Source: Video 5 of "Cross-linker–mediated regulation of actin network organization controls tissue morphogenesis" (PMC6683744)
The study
The authors ask how actin cross-linking proteins affect the organisation and contraction of the actomyosin network during cellularization, when plasma membrane grows inward between the nuclei of the syncytial embryo to form separate cells. The network lies at the leading (basal) edge of the ingressing membrane.

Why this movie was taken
It films a living embryo depleted of Cheerio (fly Filamin), by a maternally expressed anti-GFP nanobody that degrades YFP-tagged Cheerio; other movies show a control and other genotypes. Grayscale is Sqh::mCherry, a myosin-II probe. Upper panel: top view of the basal network (summed confocal slices around the basal signal peak); dark holes are basal openings. Lower panel: sagittal section. The bracket at top left gives furrow ingression depth in µm. Frames about 1.2 min apart, t = 0 to 44 min printed. Scale bars 20 µm.

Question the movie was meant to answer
How do the pattern of the basal myosin network and the shape and size of its openings change, if at all, as the furrow ingresses in a Cheerio-depleted embryo?

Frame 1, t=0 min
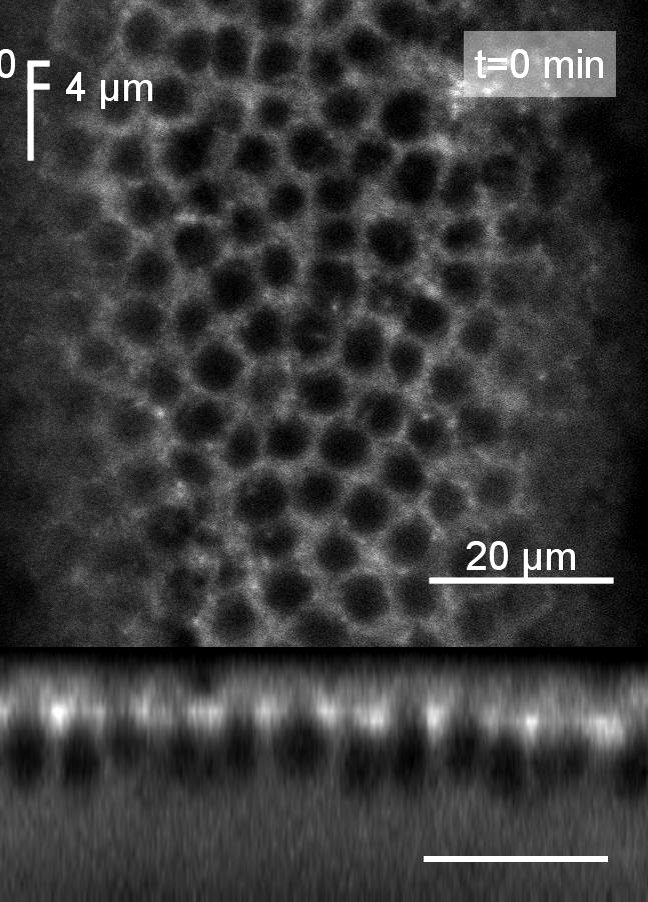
The embryo is a syncytium about to partition its cortical nuclei into separate cells. Plasma membrane grows inward between neighbouring nuclei, and its leading edge carries actin filaments, cross-linkers and myosin II, seen here through its Sqh light chain. In normal embryos this basal network first links into a polygonal array under tension, then resolves into contractile rings that round up and narrow, partly closing each cell's base. Cross-linkers hold filaments together so motor force can spread through the network, but too many can stiffen it. Filamin joins filaments into flexible, branched meshes, so depleting Cheerio tests whether the network can still organise and constrict without it.

The embryo is early in cellularization, with furrows only about 4 µm deep. In section, myosin is already concentrated at separate furrow tips, just above and between dark, rounded bodies that are probably nuclei excluding the probe. From above, myosin forms broad, hazy bands rather than sharp edges or discrete rings. The openings are mostly roundish but uneven in size; at this shallow depth, roundness need not mean ring constriction, since nuclei probably contribute to the dark areas. Fading toward the flanks probably reflects embryo curvature.

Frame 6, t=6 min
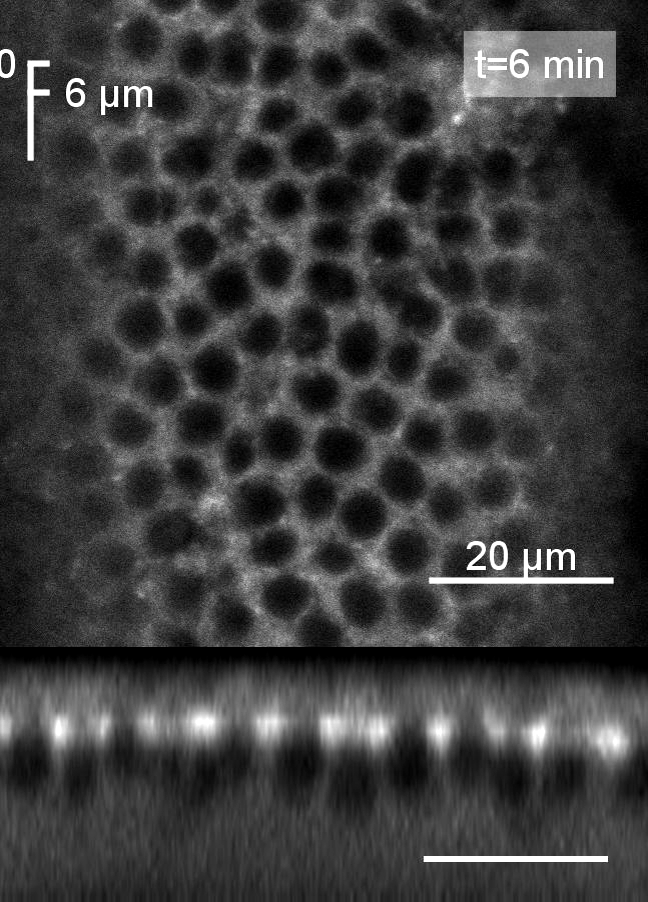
The furrows are still in slow ingression, deepening from about 4 to 6 µm in 6 min, while myosin gathers more tightly at their tips. In section, the initially uneven, partly smeared Sqh signal sharpens into brighter, more compact foci that have moved slightly inward toward the nuclei. This probably reflects myosin recruitment, or its concentration by cortical flow toward the tips; the movie cannot separate the two.

From above, the network is becoming more continuous, and openings toward the flank that were faint or patchy now have recognisable outlines. Myosin nevertheless remains in broad, hazy bands around roundish openings of uneven size, without the crisp, straight edges expected of a taut polygonal array. The openings show no consistent narrowing, so there is no sign yet of ring constriction. Without Cheerio, myosin can still reach the furrow front and link up around nuclei; whether weak cross-linking explains the diffuse pattern cannot be judged from this movie alone.

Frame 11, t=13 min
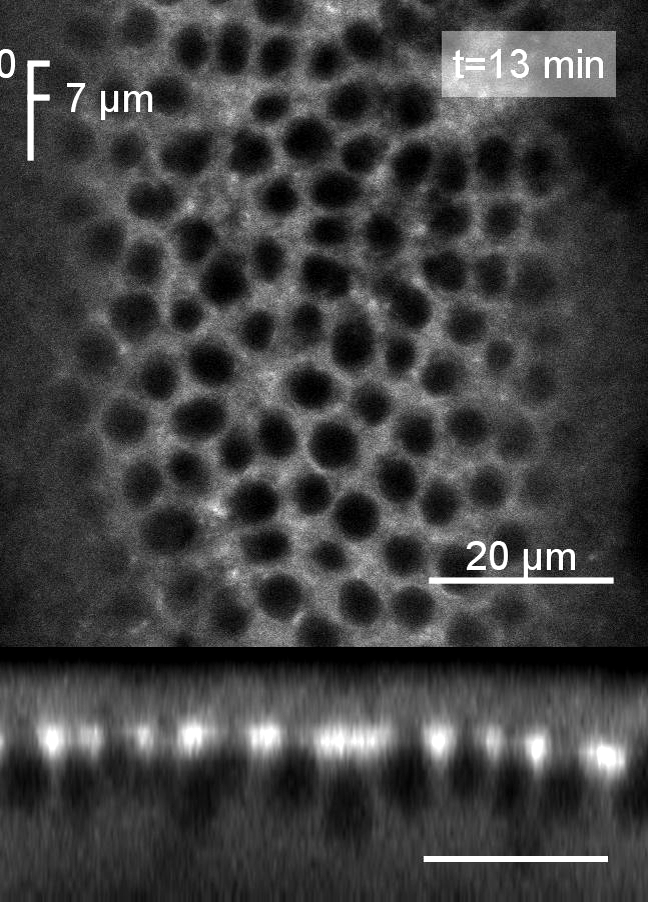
The furrows remain in slow ingression, gaining only about 1 µm in 7 min, while myosin keeps consolidating at the front and the network seals off a few of its weakest openings. Three small, already indistinct ones fill with Sqh signal: two neighbours toward the upper left and one left of centre. The other openings show no net size change, as about as many widen slightly as narrow.

In section, the tips advance together as a row of compact Sqh foci. Two neighbouring foci near the middle merge into a continuous strip where the section crosses the left-of-centre opening that is closing. Under that strip a dark body, probably the nucleus of this cell, sits about 2 µm deeper than its neighbours. A cell base may therefore be closing over a nucleus left outside it, although displaced yolk could look similar. The edges still do not straighten into a taut polygonal array, nor does myosin form distinct rings, so the Cheerio-depleted network accumulates motor without yet showing coordinated reorganisation.

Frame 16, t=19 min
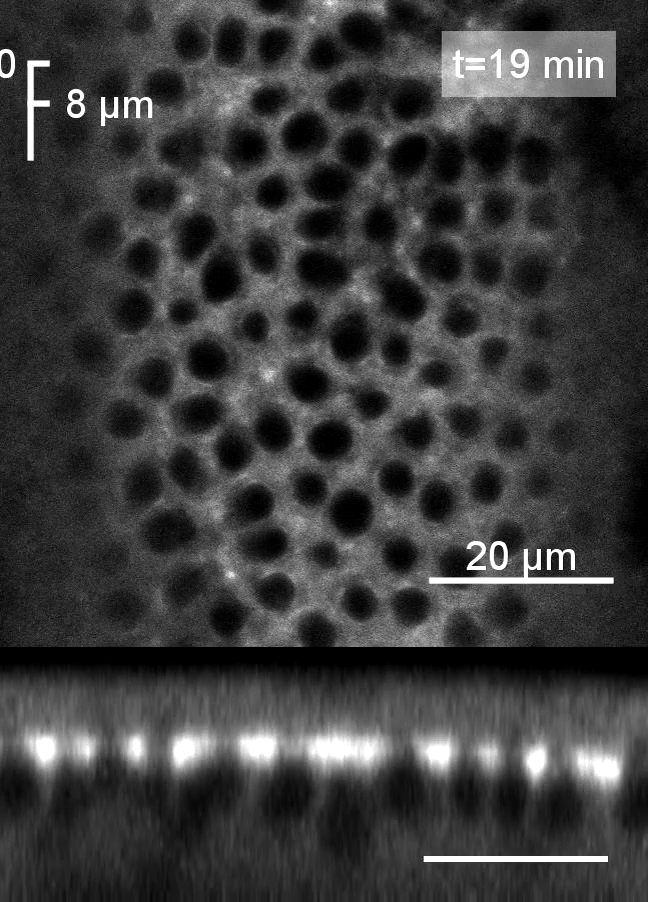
The furrows remain in slow ingression, advancing about 1 µm to 8 µm, while the basal network begins to narrow a minority of its openings. Of those followed in the middle and lower network, about a third lose more than a tenth of their area, very few widen, and the typical opening hardly changes. The shrinking ones lie especially right of centre and toward that flank, whereas the large central ones keep their size. Myosin fills the wider spaces between openings, and in section several Sqh foci spread sideways at the front, matching these broadening bands.

This probably reflects early local constriction, since the layout of neighbours is largely kept, but the front's changing position along the nuclei could still contribute. The openings are no rounder or more angular than before: they start to shrink without an intervening phase of straight, sharp edges, so the Cheerio-depleted network is not passing through a clear polygonal, taut stage. Myosin still forms shared, diffuse bands rather than a separate ring around each opening.

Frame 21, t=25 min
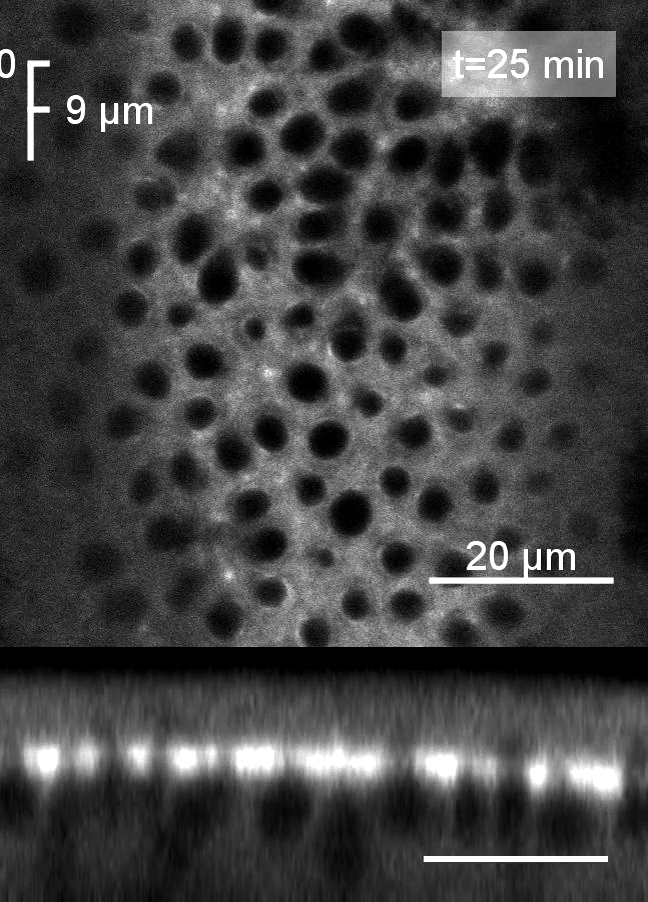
The basal network keeps constricting, but cell by cell, while the furrows gain only about 1 µm, to 9 µm. Small openings shrink furthest: several in the centre and toward the right flank are now little more than pits, and one upper-left of centre is partly filled by Sqh signal. Some large neighbours, including the big round opening low in the centre, hardly change. This widening disparity within a small area makes local contraction more likely than a uniform change in the front's depth, although unevenly placed nuclei could still contribute.

Myosin occupies the space the openings give up, and in section neighbouring foci broaden into a nearly continuous central strip. A few shrinking openings gain a brighter partial rim, a first hint of edge-concentrated myosin, but most still share diffuse bands. The Cheerio-depleted network can evidently contract; probably, force is poorly balanced between neighbours, though tension is not measured here.

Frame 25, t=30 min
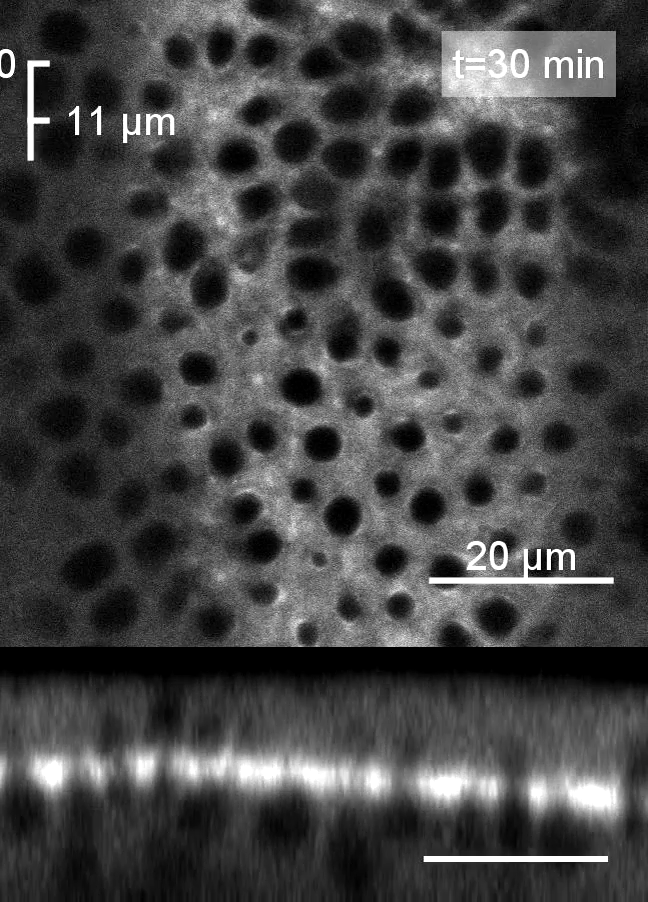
The basal network keeps tightening, now drawing in some large openings, as ingression quickens slightly, from 9 to 11 µm. Several small openings in the middle and lower field shrink to pinholes. The big round one low in the centre, which had held its size, gives up about a quarter of its area, while those toward the upper right stay wide. Constriction is therefore still uneven, with neighbours keeping their places.

More of the shrinking openings now carry a brighter Sqh crescent, usually along one side rather than as a full rim. Myosin may be starting to collect at opening edges, but most of it still fills the broad areas between cells, so separate rings have not formed.

The front also starts to pass the nuclei. In section, dark bodies, probably nuclei, which had lain below it now appear above it, and at a wide lower-left opening one spans the front through a pinched neck. Narrowing probably squeezes nuclei that have not yet passed; other embryos with premature constriction have bottleneck-shaped nuclei (PMC8081525). Dark discs becoming clearer on the left flank are probably nuclei or cytoplasm cut above the front where the embryo curves, rather than openings that relaxed.

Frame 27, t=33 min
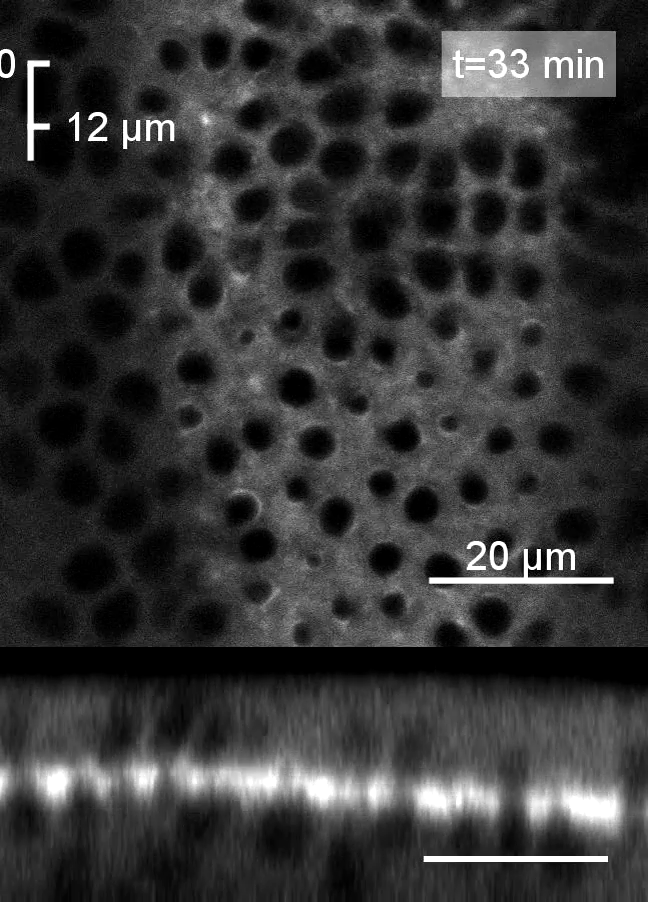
The basal network is starting to gather myosin at the edges of openings, while narrowing continues a little more slowly and the furrows advance from 11 to 12 µm. An opening at the lower left of the network carries a now crisp Sqh arc along the margin facing the middle of the network, and several small ones have thin partial rims, a few close to complete. The rounded central openings lose roughly a tenth of their area, whereas the wide group at the upper right hardly changes, so neighbours remain at different stages.

The shared bands between openings look dimmer, but the whole top view dims together, so this is no evidence that myosin is leaving the bands for the edges. In other embryos, edge-concentrated myosin marks contractile ring formation; here it is patchy and found mainly around openings that are already small. The enlarging dark discs on the left flank still fit nuclei cut above the deepening front. In section, more dark, probable nuclei stand above the front, and the one at the lower-left opening still spans it through a neck.

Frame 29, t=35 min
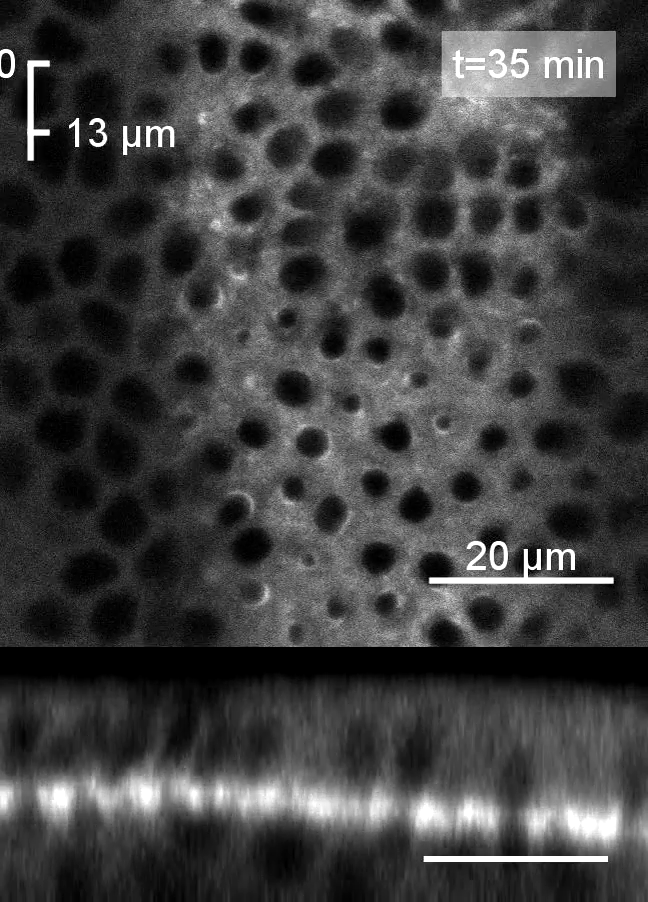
The furrows advance faster, from 12 to 13 µm, while the basal network both narrows and gathers myosin at opening edges. The lower-left arc persists, and a small opening below it develops a strong crescent. A formerly large central opening, above and to the right of the arc, keeps shrinking and gains a more nearly complete Sqh rim. Most rims remain one-sided, and neighbours with little edge enrichment sit beside them, so ring formation, if that is what this is, stays unsynchronised. Their persistence favours real local myosin enrichment over momentary fluctuations.

Pinhole openings stay small, while the large rounded central ones are now clearly smaller than at 25 min, so the gap between leaders and laggards is no longer simply widening. Several upper-right openings turn grey inside while keeping much of their width. Cytoplasm containing unbound Sqh may be replacing nuclei at the sampled depth; in the section, which runs left of centre, dark, probable nuclei lie more clearly above the deepening front. Local tilt of the front could produce the same greying, and could also contribute to one-sided crescents.

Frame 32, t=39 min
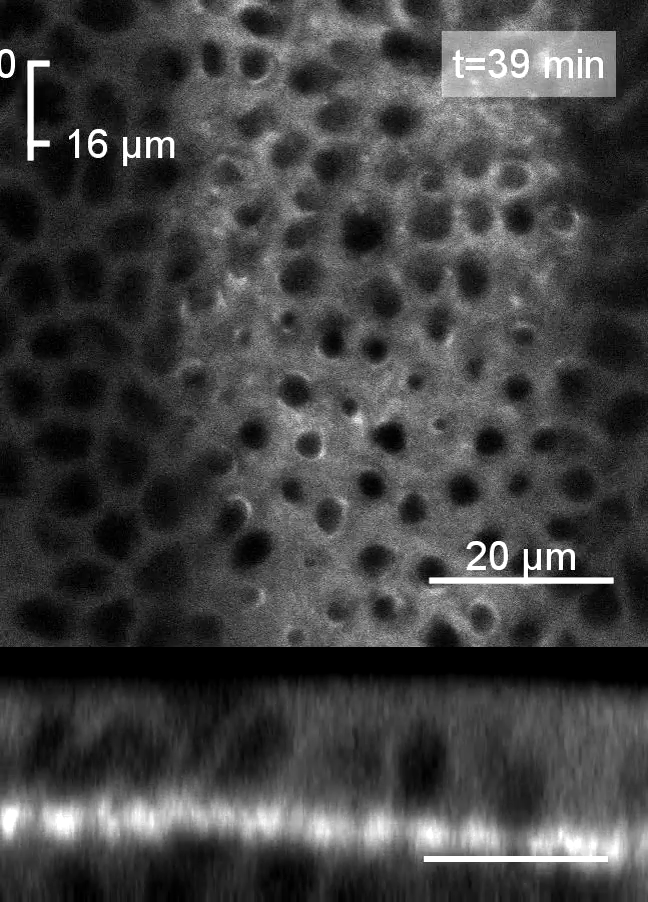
The furrows are now ingressing faster, from 13 to 16 µm in about 4 min, and the larger openings catch up in constriction. In the middle and lower network the large ones shrink most, by about a fifth, while most pinholes hardly change, so uneven sizes partly reflect staggered timing.

Ring-like myosin organisation also spreads beyond the few cells that had it. Toward the upper right, several grey, indistinct openings become smaller and gain Sqh rims over the interval, some nearly complete. Similar rims appear around one opening near the top left and another at the lower right. A shift in sampled depth may have helped reveal them.

Constriction remains unsynchronised. The large dark opening above centre stays wide, while a small crescent-marked one near the lower-left edge almost closes. Older arcs persist without all becoming full rings, and hazy myosin still fills the spaces between cells. In section, dark, probable nuclei stand well above most of the front, many leaning; at the lower-left opening one has moved almost wholly above its neck. Cheerio depletion therefore does not prevent rim assembly here, though it is late and patchy within this embryo.

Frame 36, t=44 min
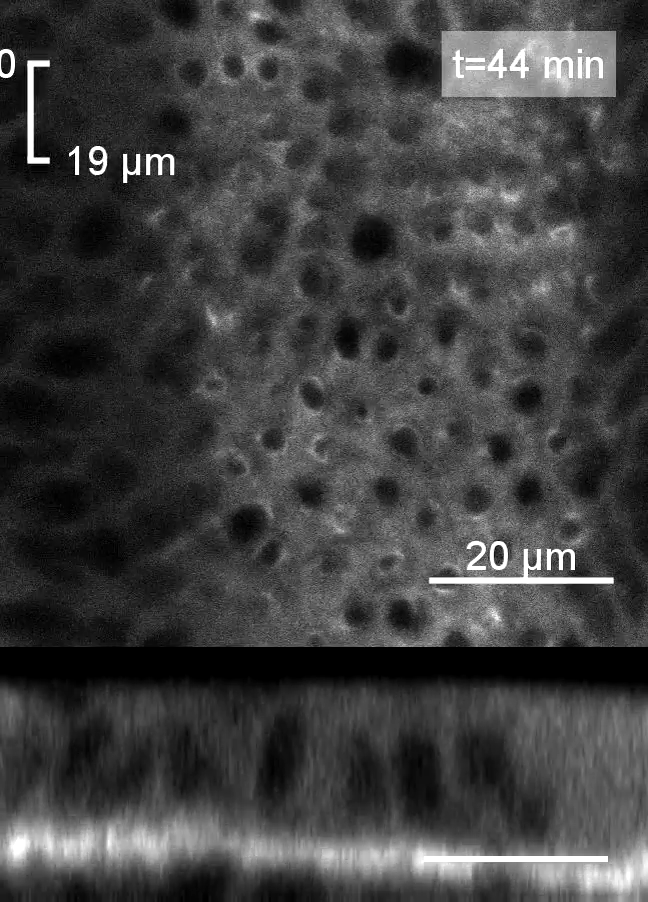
The basal network continues to close cell by cell as the furrows deepen from 16 to 19 µm. The once largest round opening low in the centre, now rimmed, shrinks to a bright speck, and a dark one below and to its right tightens into a small partial ring, so some rims do accompany constriction.

Constriction is not uniform, or even one-way. At the lower left, the arc-marked opening widens from about 6 to 10 µm² as its arc fades, while its once larger neighbour narrows from about 10 to 4 µm² after the nucleus pinched there has moved above the front. Local tension may have been lost or outpulled, but sampling above the front at this edge could instead show the wider cell body or nucleus. The large opening above centre stays wide.

Toward the upper right, rims break up into haze and fragments; the section does not cross this region, so a depth mismatch there cannot be excluded. Elsewhere in section the foci blend into a dimmer strip, and dark bodies above it, probably nuclei, look more upright.

Overall, this network contracts, but passes from broad bands to patchy rims without a clear polygonal stage or synchronous rings. A control filmed in the same study forms sharp-edged polygons and narrows in step, so this fits Cheerio depletion, though one embryo cannot prove it.

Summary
During cellularization, plasma membrane grows between cortical nuclei, and actin and myosin II at its leading edge link up and narrow each forming cell's base. Here most Filamin (Cheerio) was targeted for degradation.

From 0 to 13 min, furrows deepened slowly from 4 to 7 µm, while Sqh concentrated into compact foci at their tips and a continuous but hazy network around roundish openings, whose total area barely changed; a few small openings were lost. Narrowing began in a minority by 19 min and was widespread from 19 to 25 min. By 30 min (11 µm), pinholes sat beside wide neighbours, and probable nuclei began to pass the front, at least one through a pinched neck. From 30 to 35 min, myosin collected at individual opening edges, mostly as crescents, while large central openings also narrowed. Ingression then quickened, reaching 16 µm at 39 min and 19 µm at 44 min. Near-complete rims became more common to 39 min, then partly fragmented at the upper right; some openings closed while others stayed wide.

The network therefore recruits motor and contracts, probably under locally unbalanced forces, though tension was not measured and the front's changing depth affects apparent opening size.

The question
The movie answers descriptively: myosin passes from broad, diffuse bands around roundish openings (0 and 13 min), through uneven narrowing with myosin filling the spaces between cells (30 min), to crescents (35 min) and patchy, partial rings (39–44 min). No clear phase of straight-edged, taut polygons appears, and ring formation and closure are unsynchronised. The study's control differs at matched depth: by 6–7 µm it has sharp polygons whose openings have widened to about 24 µm² (here about 15 µm²), and they then narrow in step. Ingression from 7 to 16 µm takes about 25 min here, against about 10 min in two control movies. These contrasts fit Cheerio loss, but this is one embryo. Late behaviour is least certain at the flanks and upper right, where curvature or a depth mismatch alters sampling.

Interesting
Narrowing begins while probable nuclei still lie below the front, and at the lower left one is squeezed through a neck (27–38 min) before its opening closes. A nucleus may hold an opening wide until it passes. Confidence is moderate, since nuclei are inferred from absent probe. Embryos lacking the RhoGAP GRAF likewise lose the polygonal stage, constrict early, squeeze nuclei and prolong slow ingression (PMC8081525). A nuclear marker would test whether closure follows passage.

Small openings lead from 19 to 30 min, but their size before constriction (6–13 min) does not predict this, and large central ones shrink most from 35 to 39 min. This favours staggered onset over a lasting advantage of small size. The pattern is fairly clear, the cause unknown; depth-corrected tracking in control and depleted embryos would test it.

Many rims begin as one-sided crescents that persist for minutes (33–39 min). Myosin may be retained asymmetrically, but a tilted, curved front could produce the same look, so confidence is low to moderate; three-dimensional reconstruction of each rim would separate these.

One lower-left opening appears to rewiden late while its neighbour narrows (39–44 min), suggesting mechanical competition or local rupture. Confidence is low: sampling above the front could mimic it. Cutting one rim should make neighbours narrow if they compete.

